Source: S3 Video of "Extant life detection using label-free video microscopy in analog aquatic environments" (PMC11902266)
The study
The authors took a field digital holographic microscope to extreme watery and icy sites, as stand-ins for other planetary bodies, and asked whether active motion, morphology and optical properties can serve as signs of life.

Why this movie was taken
It is the in situ recording of seawater from Malene Bay, Greenland, a cold natural sample of mixed, unidentified content. There is no stain or fluorescent marker. Illumination is a 405 nm laser; grey levels come from absorption and scattering. In amplitude images chlorophyll-containing objects look dark, while many minerals look bright. The paper calls objects under 5 µm small and those generally over 20 µm with visible organelles large. Single panel; whether it is a raw hologram or a reconstructed plane is not stated. Scale bar 10 µm. The number at top left (0 to 284) appears to be a frame count; the instrument records at up to 15 frames per second, but the exact interval is not given for this file.

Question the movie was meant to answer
What objects are in the sample, and does each one's displacement differ from fluid flow, Brownian motion, or sinking and floating?

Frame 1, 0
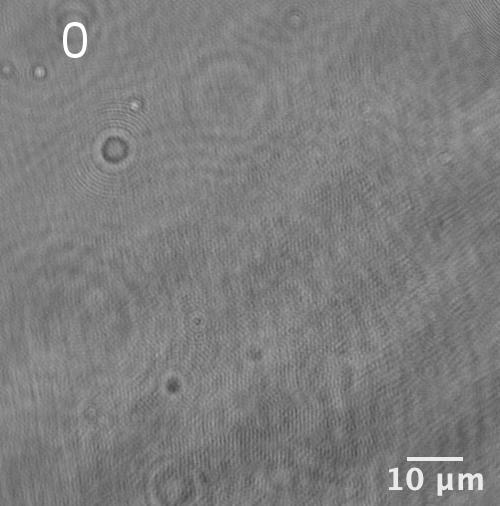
This drop of cold Greenland seawater is a mixed suspension, and nothing in it has been identified. Coastal Arctic water generally holds bacteria, small algae, flagellates that graze on them, detritus and fine mineral grains. Bacteria and flagellates can swim with rotating or beating flagella; non-motile cells and grains only diffuse, sink, float or ride the flow. At a few micrometres, viscosity stops a swimmer almost as soon as its flagella stop, so sustained travel that departs from its neighbours' drift implies work being done by a cell. The recording tests each object for that departure.

At the start the water is sparsely populated, with a handful of mostly small particles and no large cell with visible organelles. The most conspicuous is a round body about 5 µm across, dark-rimmed and ringed by diffraction fringes, so its apparent size may partly reflect defocus. A compact dark particle of 2–3 µm could be a pigmented alga, while a few small bright ones could be mineral; focus can reverse contrast, so both are guesses. Fainter ring patterns suggest other objects at different depths. The enlarged region contains no clear cell, only fringes. One frame cannot show motility, so nothing here can yet be called alive.

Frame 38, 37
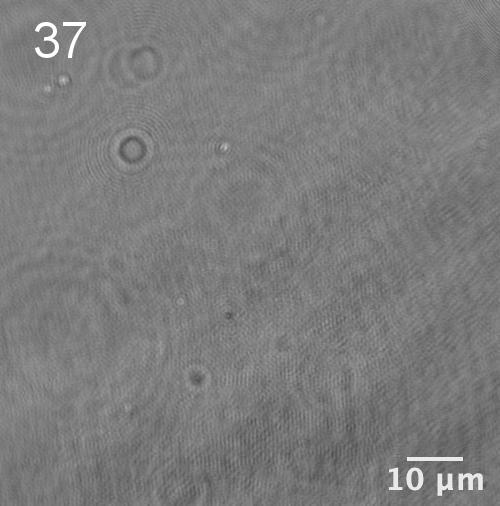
At least four objects here move as swimmers would, and slower neighbours show the drift they depart from. The round body, dark particle and bright speck are all carried the same general way by 3–5 µm. A bright cell that starts beside the round body moves past it, swings sharply sideways, then turns back, covering about 29 µm of path and 17 µm net. A second, fainter bright cell appears at about count 13 and crosses the drift for about 20 µm, passing the dark particle. A third runs in at the field's edge, five times faster than the speck, then from about count 9 only keeps pace beside it. A strongly defocused object crosses the drift by about 25 µm and doubles back. Neither smooth flow nor Brownian motion gives such paths.

The bright ones are probably flagellated bacteria, which look bright and can zigzag in seawater from this bay (PMC4728210), so mineral looks wrong for them. Tiny flagellates remain possible.

Two overlapping defocused rings also outrun the drift and could be swimmers or objects in faster water.

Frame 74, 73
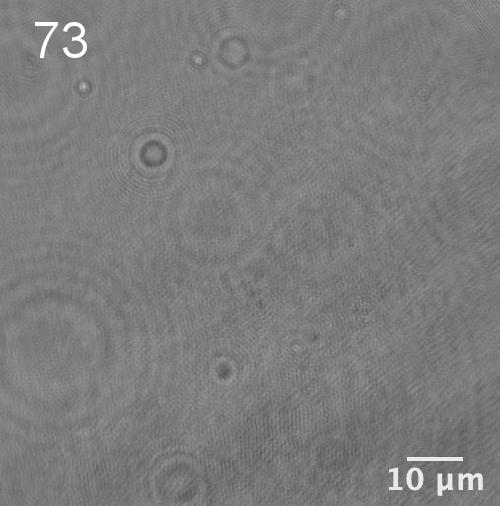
The swimming interpretation now has a stronger test: the first bright cell travels upstream. The round body, dark particle and bright speck keep drifting together by 4–5 µm. The swimmer first crosses that drift, then turns and runs about 12 µm against it before nearly halting in the plane. In earlier work on this bay, upstream runs and reversals separated swimming bacteria from drift (PMC4728210).

The second bright cell continues for about 6 µm, doubles back for 13 µm, then runs downstream faster than the drift, covering roughly 37 µm. The cell that had kept pace with the speck leaves it at about count 43 and goes some 7 µm obliquely upstream, blurring into rings, so its earlier ride looks like a pause in swimming. The strongly defocused object shuttles to and fro, 27 µm of path for only 5 µm net.

The two rings separate as the fainter one covers about twice the distance of the other, at uneven speed. Its swimming is still possible; the steady one may simply lie in faster water.

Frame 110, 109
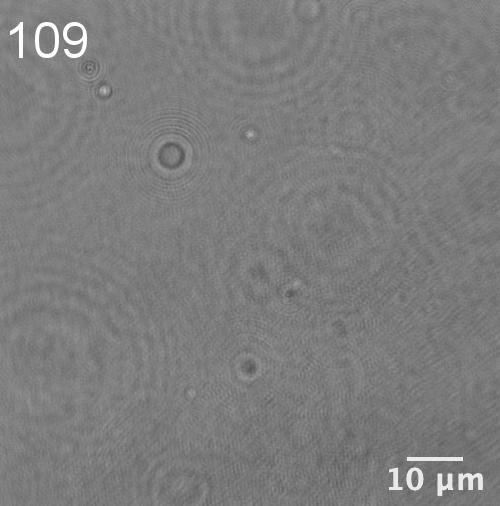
Repeated reversals now greatly strengthen the case for self-propulsion. The first bright cell runs about 18 µm obliquely downstream, slows sharply, swings roughly 6 µm back upstream, then turns again. The second runs about 12 µm downstream, reverses, and travels about 20 µm back and across, reaching a dark particle that is only drifting. Meanwhile the round body, dark particle and bright speck move together by just 3–5 µm. Run-and-reverse swimming is common in marine bacteria (PMC12173485), but a tiny flagellate could steer this way too.

The cell that left the speck also turns. It comes back about 10 µm downstream, three times the speck's travel, and rejoins it, sharpening from faint rings as it changes depth.

The strongly defocused object makes a downstream run of 22 µm net, interrupted by a short slip back. The fainter of the paired rings doubles back about 5 µm before running on, 23 µm of path for 14 µm net, so it may also be a swimmer. Its companion travels evenly for about 15 µm and stays ambiguous.

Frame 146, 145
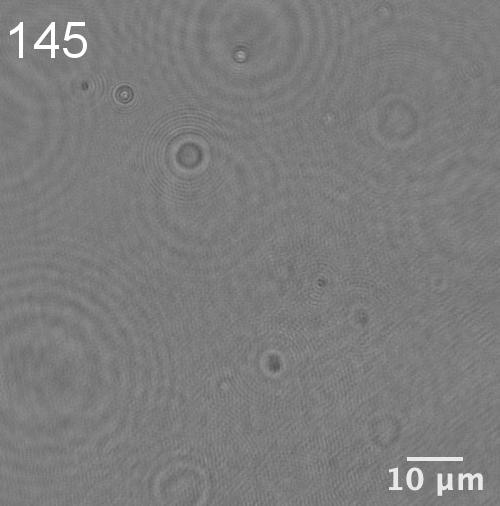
The second swimmer makes its longest run, while the first steers along a curve. The second passes the drifting dark particle and goes about 29 µm almost straight across the drift, fading and brightening on the way, probably as it changes depth. The first heads downstream, bends across the drift, then curves obliquely upstream, about 20 µm of path and 14 µm net. A gradual turn could come from uneven flagellar thrust or rotation near a surface. Meanwhile the round body, dark particle and bright speck drift 3–5 µm as before.

The strongly defocused object now reverses and travels some 25 µm upstream. Having just run downstream at much the same speed, it is very probably a swimmer, since steady flow at its depth would not turn round. The fainter of the paired rings also runs back about 7 µm before going on downstream.

The cell near the speck moves about 3 µm across with almost no downstream travel. It was bright at first and is now compact and dark, so darkness alone cannot indicate chlorophyll here.

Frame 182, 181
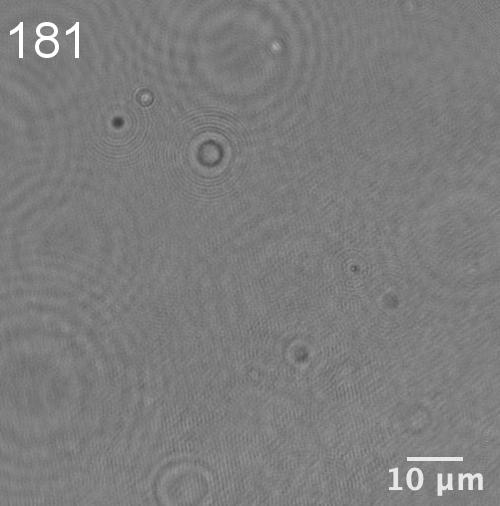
The cell beside the bright speck starts another run. It cuts obliquely past the speck, crossing the drift by about 6.5 µm, then from about count 172 stops crossing and simply rides downstream, while the speck a few micrometres away only drifts. Steady sinking or floating should not stop so abruptly, so this repeats its earlier pattern of swimming and pausing, or turning in depth. Its broadening dark image probably reflects further depth change rather than growth.

The first swimmer ends its curve with about 4 µm upstream, pauses, dashes downstream, then turns across the drift. Its net travel, about 6.5 µm, resembles that of passive objects, which move 4–6 µm; only its 17 µm zigzag path reveals propulsion.

The second swimmer continues about 20 µm almost straight across the drift and leaves the field at about count 165. Two long runs after several reversals suggest a cell that turns at irregular intervals. The strongly defocused swimmer keeps going upstream for about 25 µm, bending across the drift near the end.

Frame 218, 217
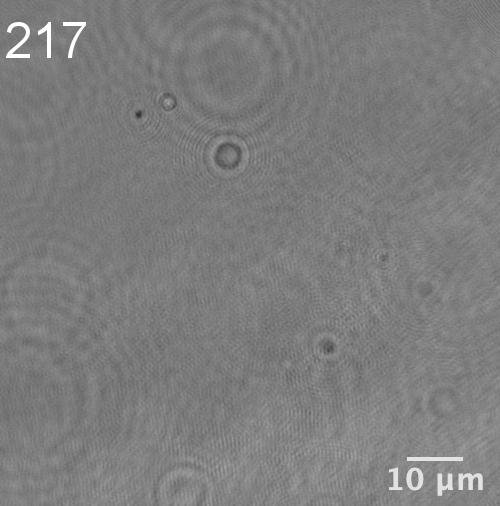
The most clearly motile cell keeps swimming across the drift and leaves the field. It runs fairly straight for about 9 µm, with a slight upstream lean, and is gone by about count 196. If the instrument ran at its maximum rate, that is about 10 µm/s, plausible for a small flagellated cell in cold water.

Most well-focused objects left look passive: 3–4 µm around the round body and roughly 4.5–6 µm farther downstream, where paths also tilt together. Three strongly defocused objects instead move 3–4 µm obliquely upstream, steadily and in parallel. Water at their depth probably flows differently, though sinking could contribute. One defocused ring barely moves; it may be stuck to a wall or lie in nearly still water.

The strongly defocused swimmer stays active near the field's edge, turning twice in about 28 µm of path. The cell beside the speck mostly rides along with it, but between about counts 196 and 210 it shifts some 2.5 µm across relative to the speck, a small further sign of swimming. Its dark image shrinks and sharpens, probably through depth change.

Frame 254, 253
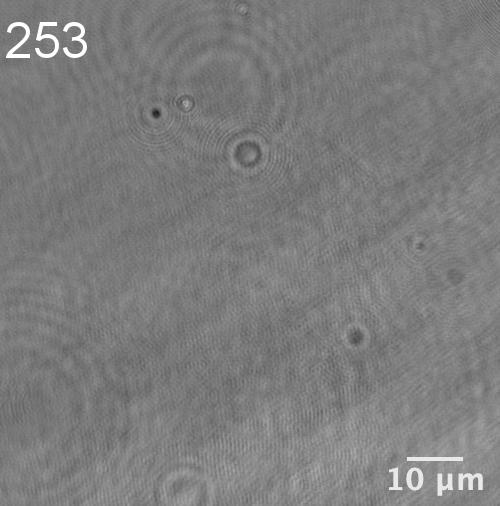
The flow accounts for nearly everything in focus. The bright speck, the round body and the dark cell beside the speck are carried 3–3.5 µm, while the dark particle and two fainter objects farther downstream move 5–7 µm along parallel tilted paths, as in the previous interval. Strongly defocused objects still drift obliquely upstream. The nearly stationary ring could be attached to a wall or lie at a depth between these opposing streams.

The suspected cell beside the speck keeps its spacing within about 0.5 µm throughout, so it shows no propulsion in the plane. Its image becomes larger and darker again, probably through a slow depth change; sinking, floating or gentle swimming would all do this. A resting cell and a grain would look alike here; only its earlier runs favour a cell.

One small bright object is the exception. It appears at the field's edge around count 228, runs about 6 µm upstream, turns at about 239, and runs some 9 µm downstream by 252. Faster water would not reverse it, so it is very probably a swimmer. Nothing shows whether it is the cell that left.

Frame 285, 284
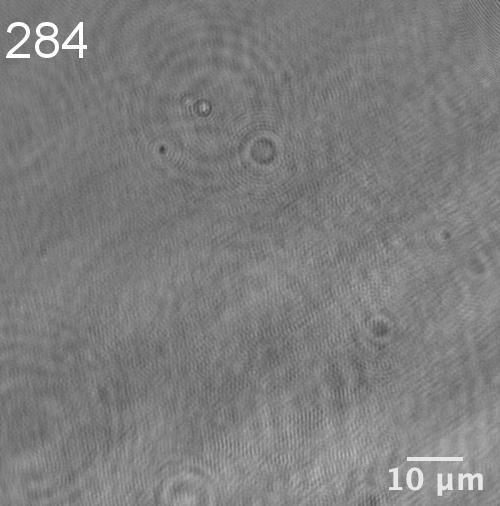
The suspected cell beside the bright speck starts moving again, another stop-start run that makes a living cell the best reading. It rides with the speck until about count 258, then crosses the drift steadily for about 6 µm and falls some 2 µm behind the speck, which only drifts 3 µm downstream. A grain should not start on its own, so a flagellated cell that alternates rest with swimming fits better. Its image shrinks again, suggesting a further change in depth.

The small bright object that entered earlier turns a second time. It travels about 19 µm across and upstream, coming within about 3 µm of the speck as it blurs, which confirms it as a swimmer. It arrives too late to have set the dark cell moving.

The round body and the objects farther downstream still move 3–5 µm with the flow, and the slow ring hardly shifts. The passive objects are not shown to be lifeless, and the swimmers remain unidentified.

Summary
This cold seawater is a sparse mixed suspension in which slow flow carries most objects and at least five objects probably swim. The round body drifts about 26 µm over counts 0–284. The dark particle and fainter objects farther downstream travel 37–47 µm along smoothly tilted paths. Several strongly defocused objects drift about 20 µm obliquely the other way, so the flow probably also changes with depth, although sinking could contribute.

One small bright cell doubles back by count 37, runs upstream by 73, reverses again by 109, curves by 145 and leaves by about 196. A second bright cell appears at 13, reverses several times, then runs nearly 50 µm across the drift and leaves at about 165. A third rides beside the bright speck (9–43), runs upstream, returns by 109, crosses the drift (145–172), rides again until about 258, then crosses again, changing from bright to dark on the way. A strongly defocused object turns repeatedly, and runs about 20 µm downstream, then some 50 µm upstream (73–181). A late bright object enters near 228 and turns twice. Such motion needs continuing propulsion, probably flagellar, although no flagella are resolved.

One slow ring creeps only a few micrometres over the movie. It could lie near a wall, or at a depth where the opposing drifts cancel.

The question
The movie answers this for its best-followed objects. Motility is clear for the first (0–196) and second (13–165) bright cells, whose reversals and upstream or cross-flow runs rule out smooth flow, Brownian steps and steady sinking or floating. It is strong for the late bright object, for the stop-start object beside the speck, and for the defocused object that reverses, which is hard to follow after about 217. A fainter defocused ring that twice doubles back (73–135) is probably motile; its steady neighbour remains ambiguous because flow at its depth is unknown.

The round body, speck, dark particle and fainter downstream objects mostly follow the flow throughout; slow sinking or floating is not excluded. Identity is not answered. Bacteria in seawater from this bay have been reported to look bright and to zigzag (PMC4728210), which fits the bright swimmers, but contrast here changes with depth, and no large cell with visible organelles appears.

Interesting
1. The object beside the speck seems to alternate swimming with rest. It rides the flow for about 34 counts, leaves and returns, runs across, then rides for roughly 85 counts, at least 5 s, with one sideways step of about 2.5 µm, before running again. This could be intermittent foraging or energy saving. Confidence is fairly high for the stop-start path and low for its purpose, because swimming in depth could resemble rest. Three-dimensional tracking of many cells, compared with killed controls, would test it.

2. The first bright cell both reverses sharply and curves gradually. It may combine reversal of flagellar rotation with surface-induced turning, or steer as a small flagellate does. Confidence is high for the path and low for the mechanism. Faster imaging with flagellar staining, at measured distances from the walls, would separate these.

3. The round body keeps much the same size and fringe pattern while drifting. If gravity acts along the viewing axis, it could be a nearly neutrally buoyant non-motile cell, though a droplet is possible. Confidence is low. Chlorophyll autofluorescence, DNA and lipid stains, and measured sinking speed would test it.

